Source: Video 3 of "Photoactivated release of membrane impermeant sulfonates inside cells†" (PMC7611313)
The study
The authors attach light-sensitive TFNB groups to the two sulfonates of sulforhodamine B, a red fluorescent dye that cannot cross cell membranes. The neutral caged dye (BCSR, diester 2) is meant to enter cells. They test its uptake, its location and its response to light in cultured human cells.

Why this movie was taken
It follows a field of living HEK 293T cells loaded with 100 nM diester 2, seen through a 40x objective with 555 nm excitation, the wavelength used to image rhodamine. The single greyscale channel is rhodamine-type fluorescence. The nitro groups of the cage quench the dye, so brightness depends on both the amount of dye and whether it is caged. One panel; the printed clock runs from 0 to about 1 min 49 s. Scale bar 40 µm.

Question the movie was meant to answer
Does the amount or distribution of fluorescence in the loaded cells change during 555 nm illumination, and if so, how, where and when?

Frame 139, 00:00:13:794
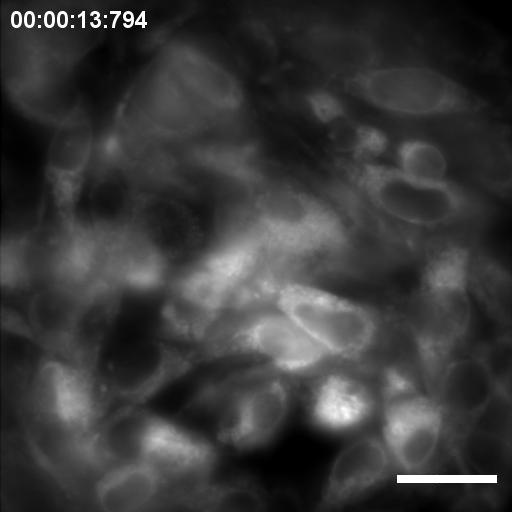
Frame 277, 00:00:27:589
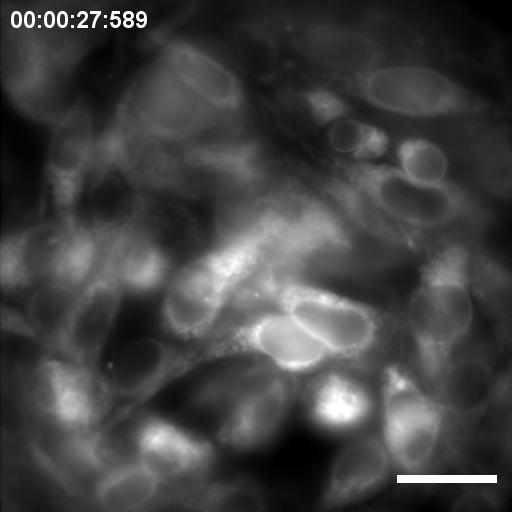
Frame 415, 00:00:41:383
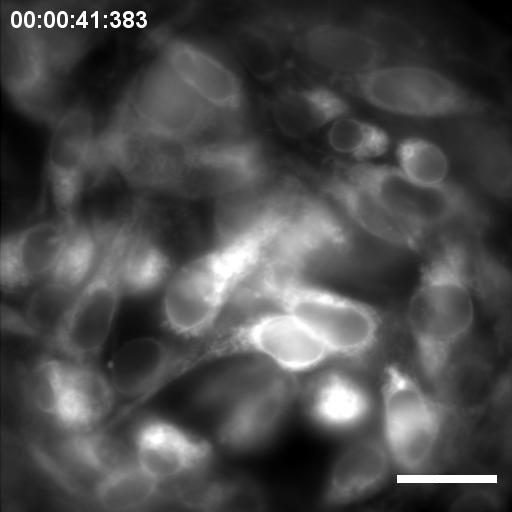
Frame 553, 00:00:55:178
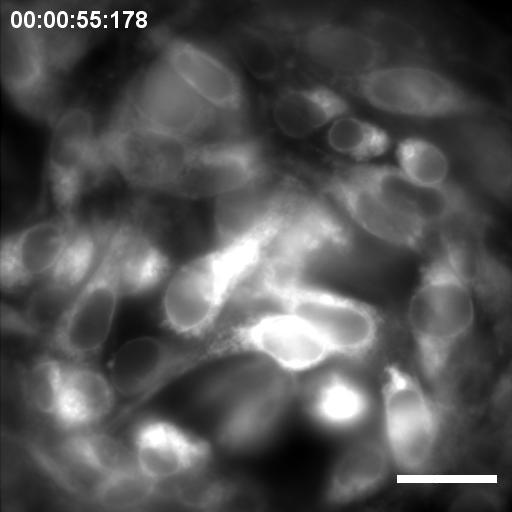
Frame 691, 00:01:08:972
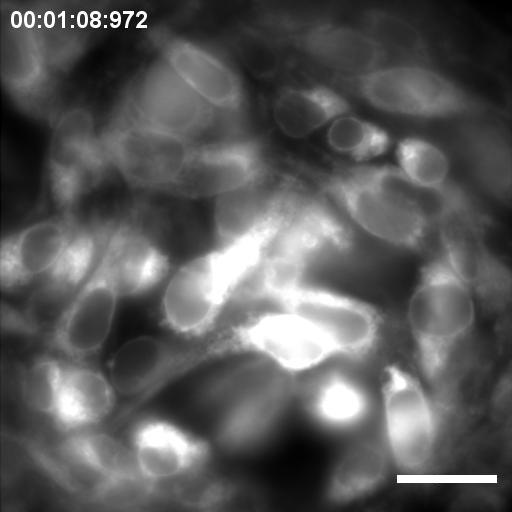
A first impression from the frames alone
The dye brightens about twofold yet stays out of nuclei, so the emitting product seems slow to leave membranes. Seen: the oval nucleus at the left, the upper-right nuclei and the upper nucleus of the central pair stay darker than their cytoplasm to the end, and the mesh-like, rim-outlining pattern is kept. Established: small soluble molecules pass nuclear pores quickly, so a freely dissolved charged dye should even out the contrast. Inference: the brightening species may still be membrane-associated, for example a monoester with one cage and one charge acting as an amphiphile, or a dye held inside the ER lumen or mitochondria. This would make uncaging and relocation two separate steps. The background predicts trapping by charge but does not say that the product should remain on internal membranes. Widefield haze and saturation limit this reading.

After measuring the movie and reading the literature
Brightening dye gains in nuclei late
In this short movie the dye glows about twice as bright while most measurable nuclei stay darker than their surroundings, but in another movie from the same paper 12 of 12 measured nuclei go on brightening after the average cytoplasm has levelled off, so the movie may show only the early part of a redistribution the authors already describe.

No movie here has optical sections or a dark interval after light, so mechanism cannot be settled. What can be tested is whether nuclei stay dark as the dye brightens.

The plain observation largely holds. The field brightens 2.1-fold, and in 6 of 7 measured pairs the nucleus is still darker at 109 s; the exception has a poor cytoplasm region. Two of the cells the first reader named are too clipped to use. Focus shifts during the first 40 s. Afterwards, nuclei rise proportionally more than cytoplasm in 6 of 7 pairs, but local haze also rises. This movie alone cannot show whether dye is entering nuclei.

Video 2, one field at 100x, is a better test. Mean cytoplasm levels off by about 65 s, while 12 of 12 nuclei rise a further 12-33 grey levels by 194 s; paired cytoplasm falls in 9 and rises less than the nucleus in 3. Three of four gap regions stay steady and a dark mark keeps its contrast. The gap-corrected nuclear ratio stays near 0.22-0.27 from 5 to 45 s and reaches 0.62; granules fade. In Video 1, one cell, the nucleus doubles and three unclipped cytoplasm regions rise 1.07-1.42-fold.

Some results go the other way. Nuclei in Video 2 begin to brighten with the cytoplasm, with similar time constants (30-40 v 32 s), so there is no initial lag. Whole-frame sharpness falls threefold. In Video 4, apparently the same field later, the corrected ratio is lower in 4 of 7 pairs and higher in 3, with clipping and different focus.

Thus 'stays out of nuclei' is too strong for Video 2, and for Video 3 it may reflect an early stage: a similar fold brightening is reached in Video 2 at about 20 s. That match is inferred.

The source paper covers most of this. It reports redistribution, plots nucleus above cytosol after about 40 s (Fig 5C), and tests the proposed monoester directly: loaded in HeLa, it is mainly cytoplasmic (Fig S3). In vitro the monoesters predominate midway (7:16:1). It does not state that nuclear gain outlasts cytoplasmic brightening.

A membrane-held, partly emissive monoester fits but is untested in these movies. Slow dissociation, bleaching, light damage and a two-pool geometry remain possible. Verdict: partly confirmed, partly supported, essentially in the source paper; what is left is the timing of the nuclear gain in 12 nuclei of one field.

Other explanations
1. Two pools, no slow step: free dye fills nucleus and cytosol alike and organelle dye adds to the cytoplasm, so nuclei look darker. For: nuclei brighten from the start with cytoplasm-like time constants; Fig 5C traces overlap to about 40 s. Against as a full account: Video 2 after 65 s. As a sufficient account of Video 3: about 40%.
2. Haze or focus. Strong in Video 3 (gaps up 1.29-1.65-fold; focus shift). Video 2 after 65 s: 3 of 4 gaps steady; a dark mark keeps contrast (0.60 to 0.61) and most edge gradient (0.143 to 0.136). But gaps do not measure haze directly above nuclei, and total sharpness falls. About 15% for Video 2.
3. Bleaching of cytoplasmic dye can explain the flat or falling cytoplasm (9 of 12 ROIs) but not rising nuclei. Contributory.
4. Light damage to mitochondria releases dye. Not excluded; granules fade. FCCP insensitivity (Fig 4) argues only against simple depolarisation. About 15-20%.
5. Dye enclosed in ER lumen or matrix. Continued nuclear gain argues against permanent enclosure of all dye; partial enclosure untested.

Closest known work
Nearest: PMC7611313 (opened, the source): same dye and cells, nuclear and cytosolic traces, redistribution, monoester control. Left as new: only the quantified late nuclear gain in Video 2 (12 of 12 nuclei, one field).
PMC10242765 (opened, passages): yellow-light COUPY photocage in HeLa mitochondria; the photoproduct also stays mainly mitochondrial, and DNP (added or released) sends Rho123 to cytoplasm and nucleus. Same: retention after uncaging and organelle-to-nucleus dye shift. Different: cationic product, depolarisation mechanism.
PMC13014241 (opened, passages): two-cage dyes photolyse in two steps, prolonging activation. Different: no sulfonate trapping or nuclear shift in the passages seen.
PMC12867411 (abstract and one methods passage only): passive nuclear transport of 500-20,000 Da cargoes varies with cell line; cautions against assuming instant equilibration. Different dyes and cells.
PMC9346974 (not opened, abstract): sulfonated rhodamines are cell-impermeant.

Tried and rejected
Raw N/C over the whole main movie: focus shift early, clipping late. Gap subtraction in the main movie: meaningless for 2 of 7 pairs. Whole-cell fixed mask in Video 1 (0.91 to 1.26): 15% of cytoplasm clipped, cell moves. Video 4 as a later time point: 4 of 7 pairs lower, 3 higher; not decisive because of clipping, focus and unknown delay, but reported as evidence not favouring my reading. Raw early N/C in Video 2: gaps clipped at 0, so offset-biased. One Video 2 pair (n25_190) has cytoplasm no brighter than its nucleus, so its ratio is uninformative, though its nucleus also rises. Search for microinjected sulforhodamine: no direct test found.

